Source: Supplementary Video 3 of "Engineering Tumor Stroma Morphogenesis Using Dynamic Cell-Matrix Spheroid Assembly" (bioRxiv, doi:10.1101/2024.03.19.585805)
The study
The authors seed colorectal cancer cell lines in ultra-low attachment round-bottom 96-well plates, alone or with low concentrations of extracellular matrix material (decellularized pig small intestine submucosa, purified Type I Collagen or Matrigel), and compare the 3D cultures.

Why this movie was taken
It is one of a set of live time lapses comparing cell lines and matrix types from seeding onwards. According to the file name, this one shows MC38 mouse colorectal cancer cells with Type I Collagen, days 0 to 3. The collagen dose was matched to the soluble collagen in the intestinal matrix (used at 125 µg/mL). About 2,500 cells were seeded per well. One well, single panel, greyscale transmitted light, no fluorescent marker; the collagen is not labelled. 10x objective. Imaging began within 5 min of plating, with an image every 15 min, and paused during feeding. No clock or scale bar is visible; 192 frames at 15 min would be only 48 h, so the exact time per movie frame and the span are unsure.

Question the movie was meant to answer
How do MC38 cells arrange themselves over time when Type I Collagen is in the medium?

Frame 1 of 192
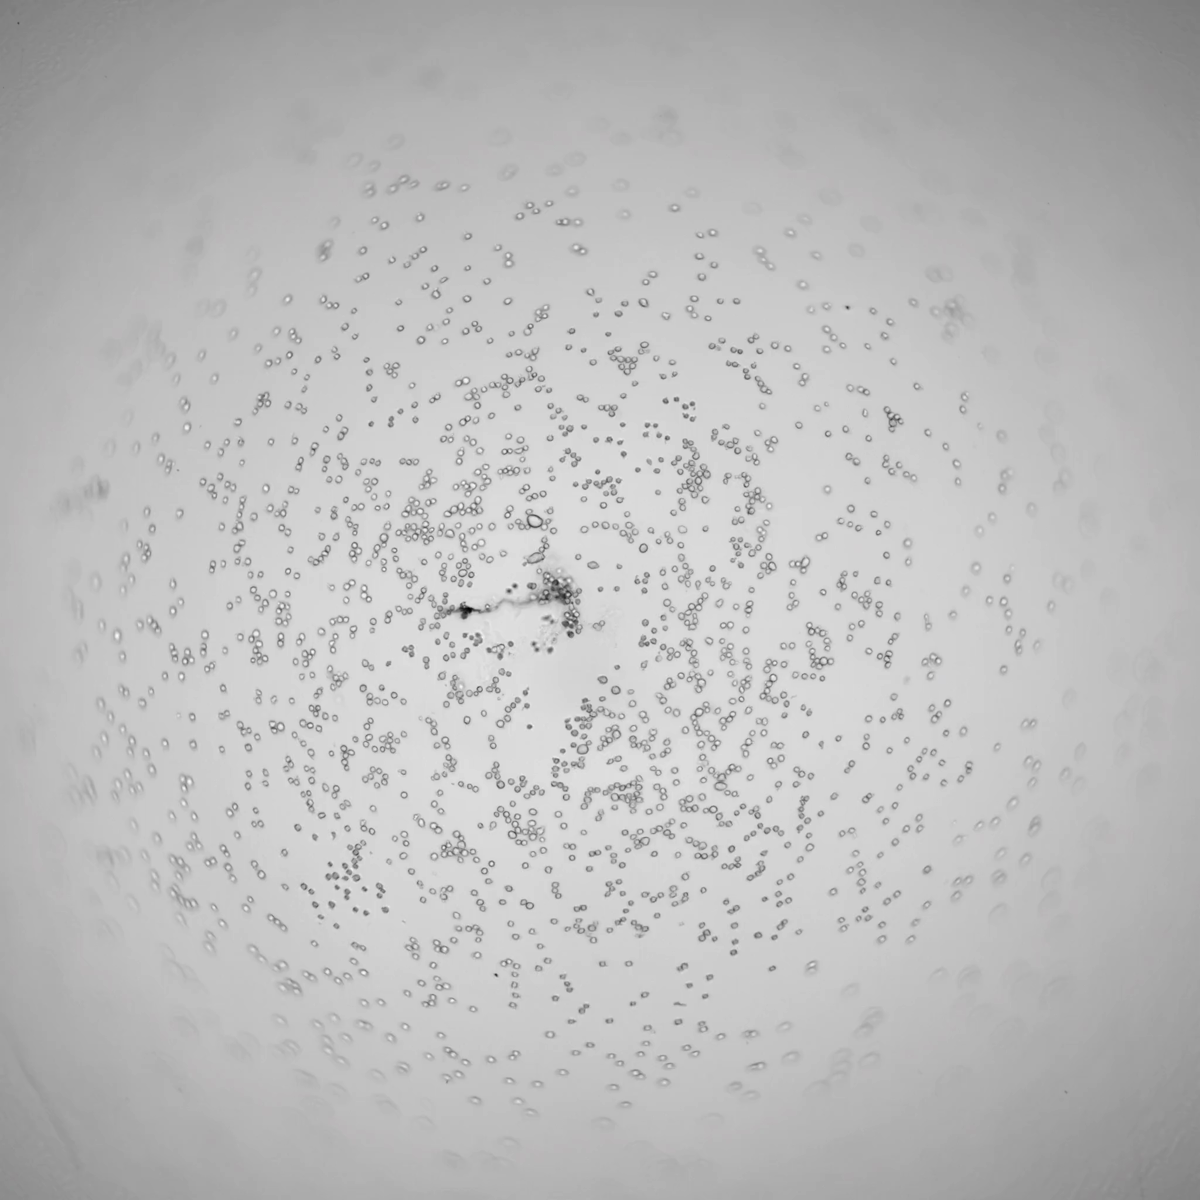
MC38 cells, a mouse colon carcinoma line, have just been seeded as single cells over a surface that gives them almost nothing to grip. The ultra-low attachment coating blocks protein adsorption and integrin anchorage, and the curved floor lets gravity gather cells toward the centre. Under such conditions, carcinoma cells usually find one another through cadherins and then compact by actomyosin tension. Soluble Type I Collagen adds a second route: at neutral pH and 37 °C it assembles into fibrils, which cells can bind through integrins such as α2β1, pull on and use as bridges to distant neighbours. The experiment asks which arrangement results when this matrix is present.

At this moment the cells have not organised themselves and are probably still on their way down. Nearly all are round and separate, with short chains and small groups that probably reflect chance contact, and none is clearly spread. The exception lies near the well centre, where a thin strand joins two dense knots of cells beside a largely cell-free patch. The strand is probably a piece of already-gelled collagen that caught cells during mixing, though a stray fibre or debris is possible since collagen is unlabelled. Within minutes of plating, this clustering more likely reflects trapping than migration or traction.

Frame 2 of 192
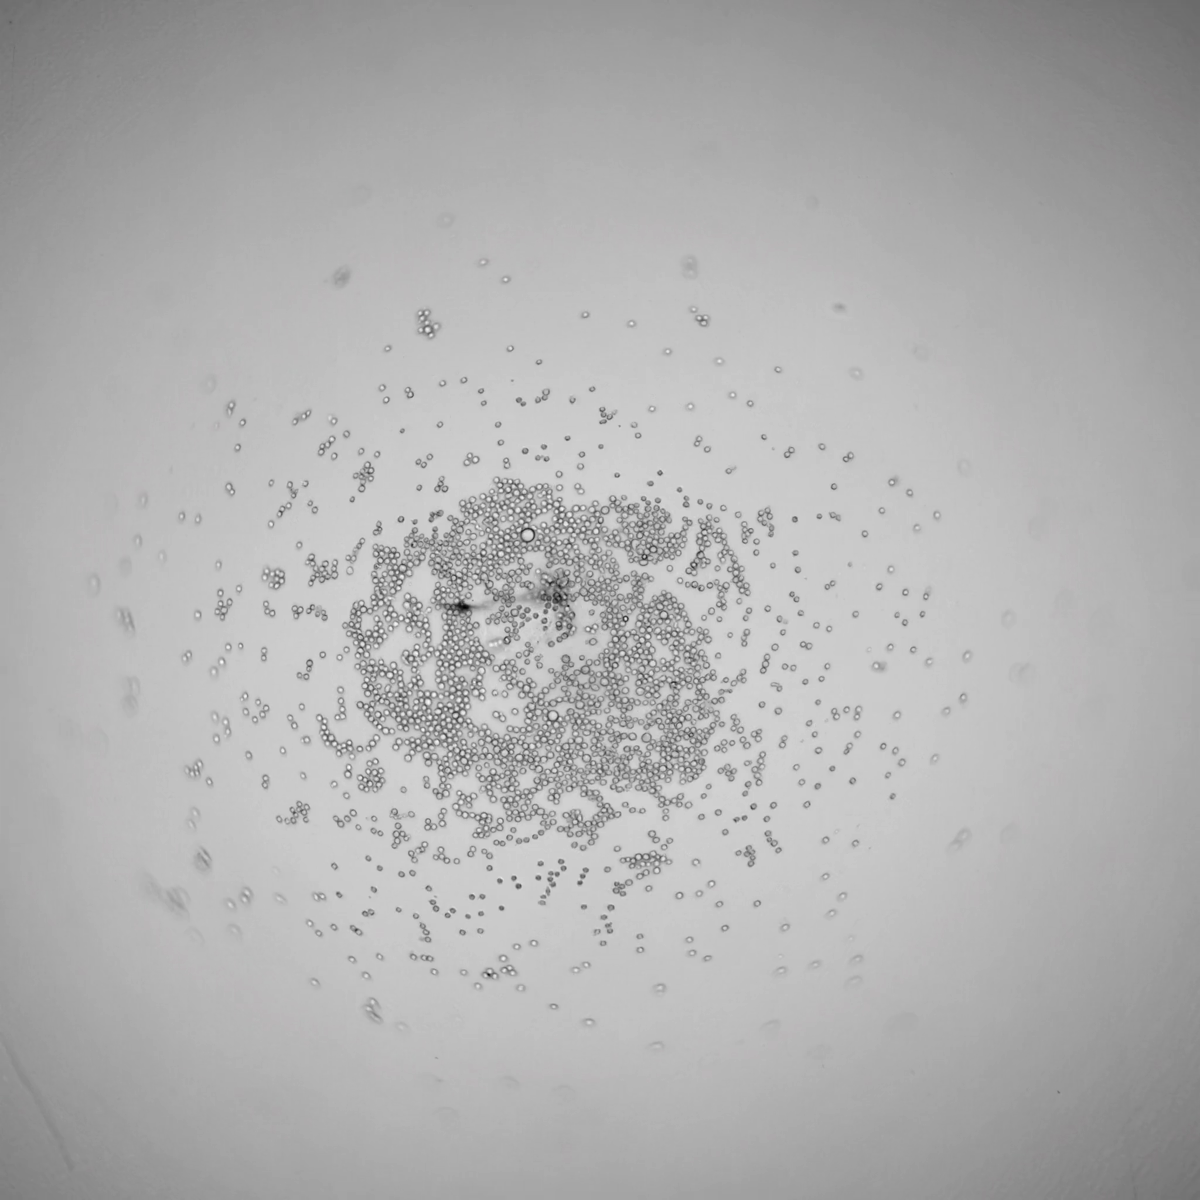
The MC38 cells have been gathered into a loose central sheet, most likely by gravity, as they roll and slide down a curved floor they cannot grip. Many have moved inward by ten or more cell diameters in one frame interval (nominally 15 min), far faster than carcinoma cells usually crawl.

Collagen contraction is an unlikely cause, because the two knots on the strand have kept their spacing while free cells collected around them. The patch beside the strand is still sparsely filled, perhaps because transparent gel occupies it, though incomplete packing could also leave such gaps.

The cells now touch many neighbours, but they remain round with distinct outlines, and the sheet has open holes. This is crowding without compaction. It brings cells close enough for cadherin contacts to form, but whether they have begun to adhere cannot be told here.

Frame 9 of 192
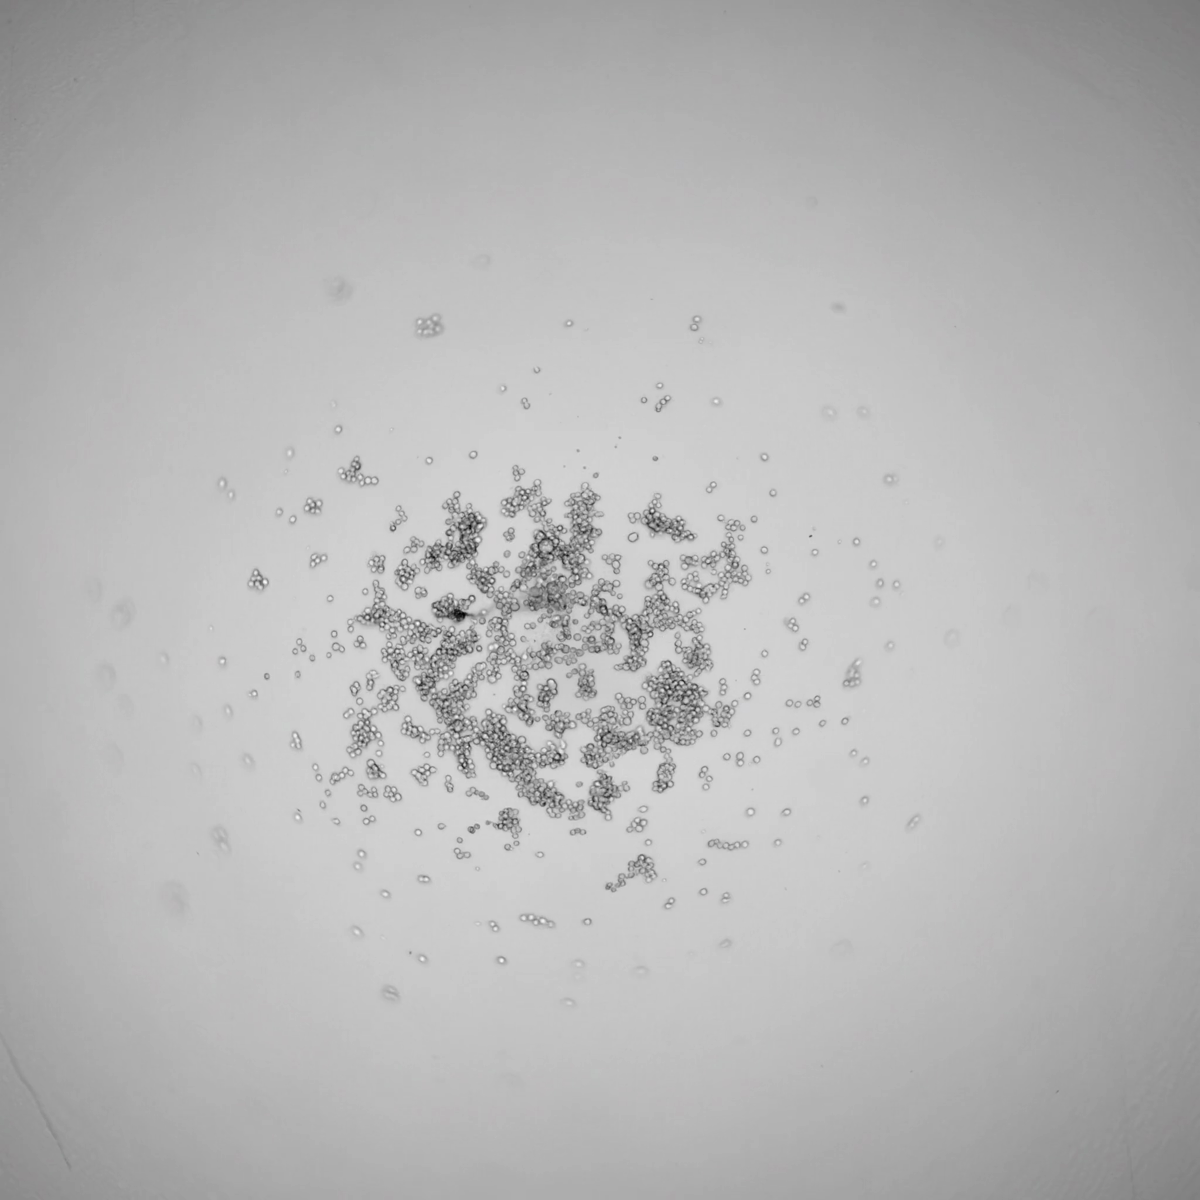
The MC38 cells have switched from being gathered by gravity to pulling on one another. Settling first completed a nearly continuous sheet, largely filling the sparse patch beside the strand, so incomplete packing explains that gap better than a gel barrier. Over the next several frames, nominally more than an hour, the sheet broke into chains and islands that thickened and darkened as cells piled up, while gaps widened between them.

Gravity alone would close such gaps, so the cells are probably now adhering and drawing neighbours in by cortical actomyosin tension. With little grip on the floor, a sheet under tension tears and beads up, much as a liquid film dewets.

The pulling is still local: the colony's outline has barely shrunk, and the two strand knots keep their spacing although cells have clumped around one. Cadherins, collagen fibrils bound by integrins, or both could link the cells. Individual cells remain round and distinct, so this is aggregation before tight compaction.

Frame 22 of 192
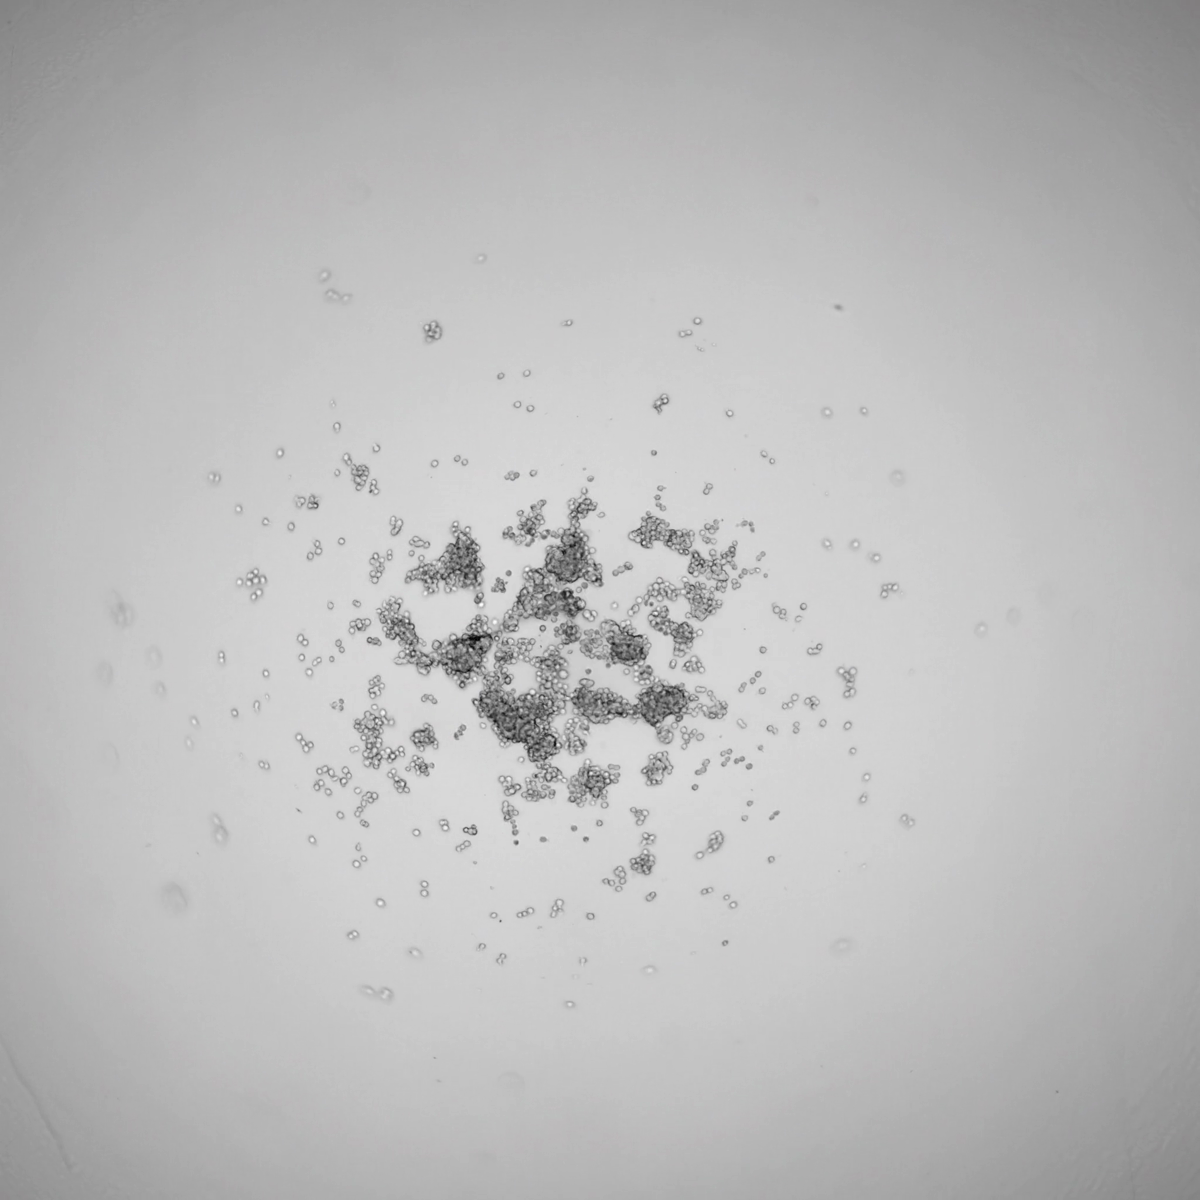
The MC38 cells are now coarsening from many loose islands into fewer, thicker aggregates, and the larger ones have begun to compact. Over nominally about three hours, chains shortened and pulled their cells into neighbouring lumps. The long arc at the colony's lower edge drew up and inward into one dense mass, and the big cluster to its right shrank and darkened without gaining many cells. Cell outlines are blurring in these cores and some margins are smoothing, as expected if contacts widen under actomyosin tension, although stacking also hides outlines.

Pulling still depends on local links. Aggregates joined by cell bridges draw together, while outlying singles and small groups stay scattered, so no well-wide collagen network is visibly contracting.

The darker strand knot has been drawn into an aggregate, and the strand can no longer be traced across the gap. Cells probably gathered or buried it, but its identity, and collagen's share of the pulling, remain unresolved.

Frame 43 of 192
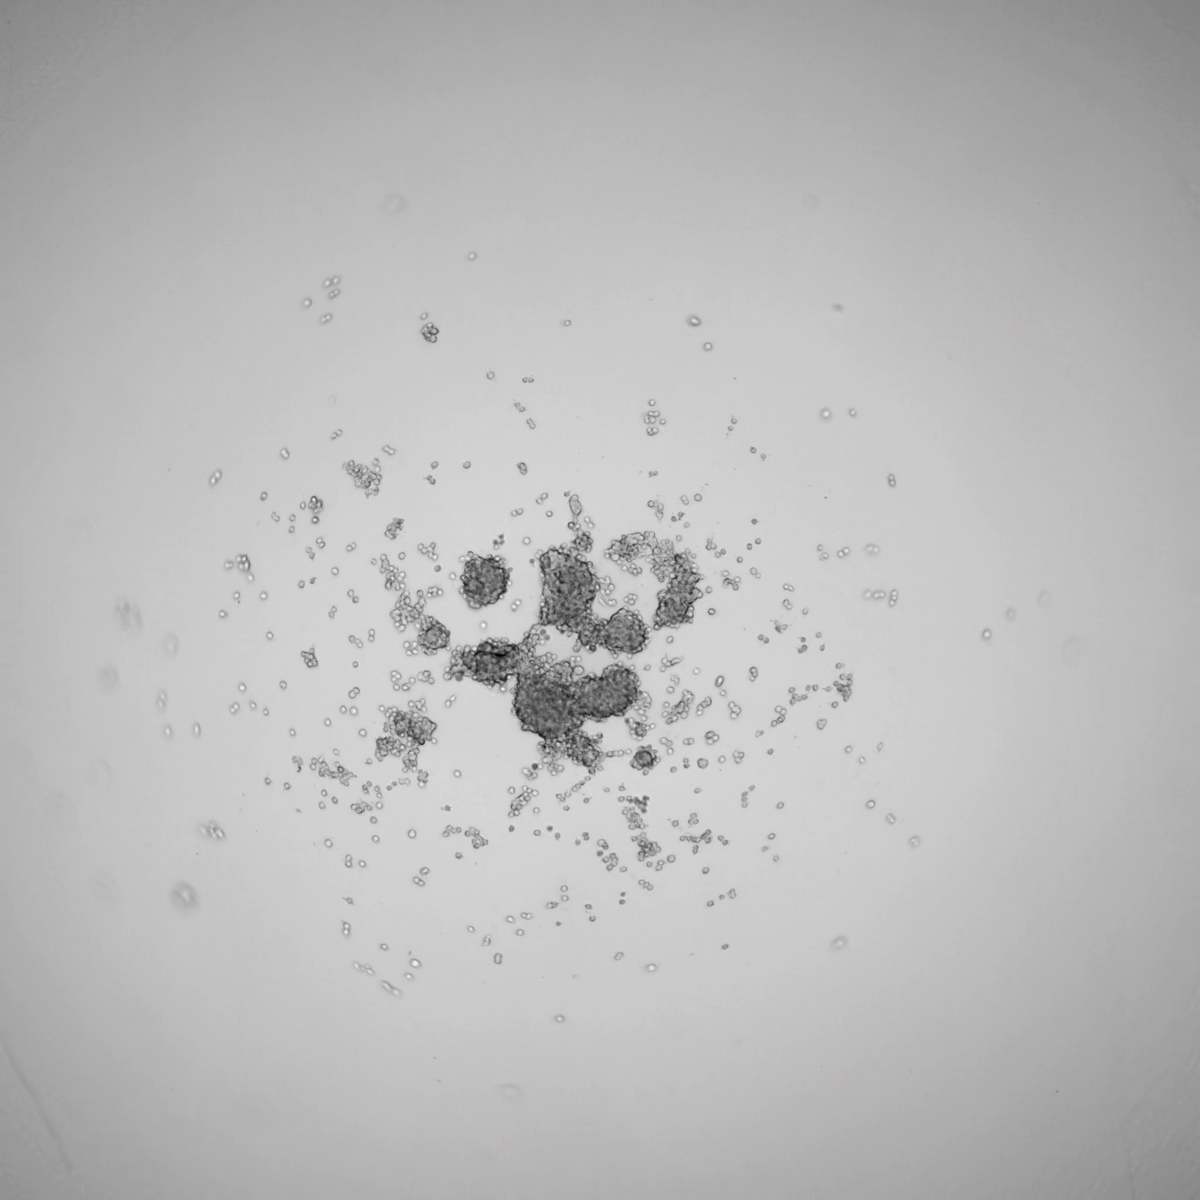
The MC38 aggregates now behave like cohesive, slowly flowing tissue: they round up and fuse where they touch. Over nominally five hours, two linked clusters on the lower side first merged into one smooth, sausage-shaped body, which then drew against the large lower mass. The two upper central clusters joined later. Notches still mark the newest junctions, so fusion is incomplete. Rounding and shared borders suggest that adhesion and actomyosin tension are minimising exposed surface, although loose, round cells still rim many aggregates.

On the upper right, small groups first linked into an arc and then began condensing at its lower end, repeating the earlier sequence. The upper-left cluster lost its ragged arm, became nearly spherical and shifted inward with no visible cell bridge. Gravity on the curved floor could explain that, as could unseen collagen fibrils.

Many outlying cells remain scattered, so recruitment is still local. The dark knot persists within the left-central aggregate, supporting incorporation of the strand material, though its identity stays unknown.

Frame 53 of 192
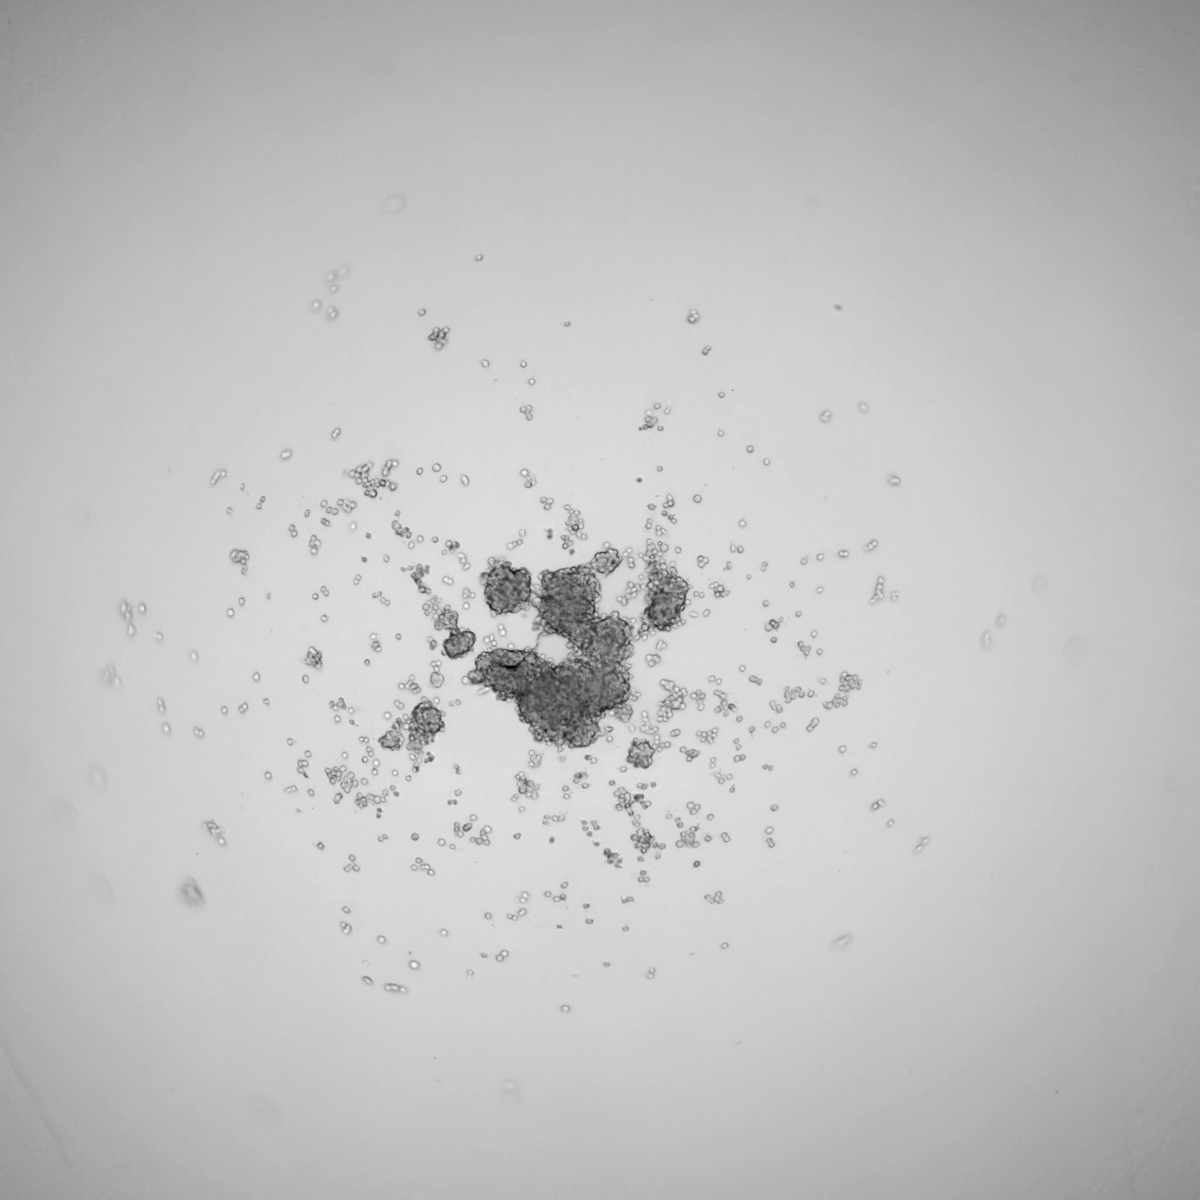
The MC38 aggregates are merging into one C-shaped tissue, as fusion spreads along the contacts already made. Over nominally two and a half hours, the lower mass first absorbed its sausage-shaped neighbour and lost the notch between them. The left-central aggregate then broadened its junction with that mass, and the upper pair joined it from the right, leaving a cell-free hole whose left side is closed only by a strand. This is a gap left by fusion, not a secreted lumen. Filling notches and a retracting lower tail fit adhesion and cortical tension reducing exposed surface.

On the hole's left side, the cell chain thinned to that fine strand, probably stretched cells or cell-bound collagen. The upper-left cluster moved inward until it almost touched the upper mass.

Tension can also break weak links: the upper-right arc split. Its larger part rounded where it was, while the small upper part crossed to the upper mass and now touches it. At lower left, a loose group independently condensed into compact lumps. Many outer cells remain scattered, so there is still no sign of well-wide collagen contraction.

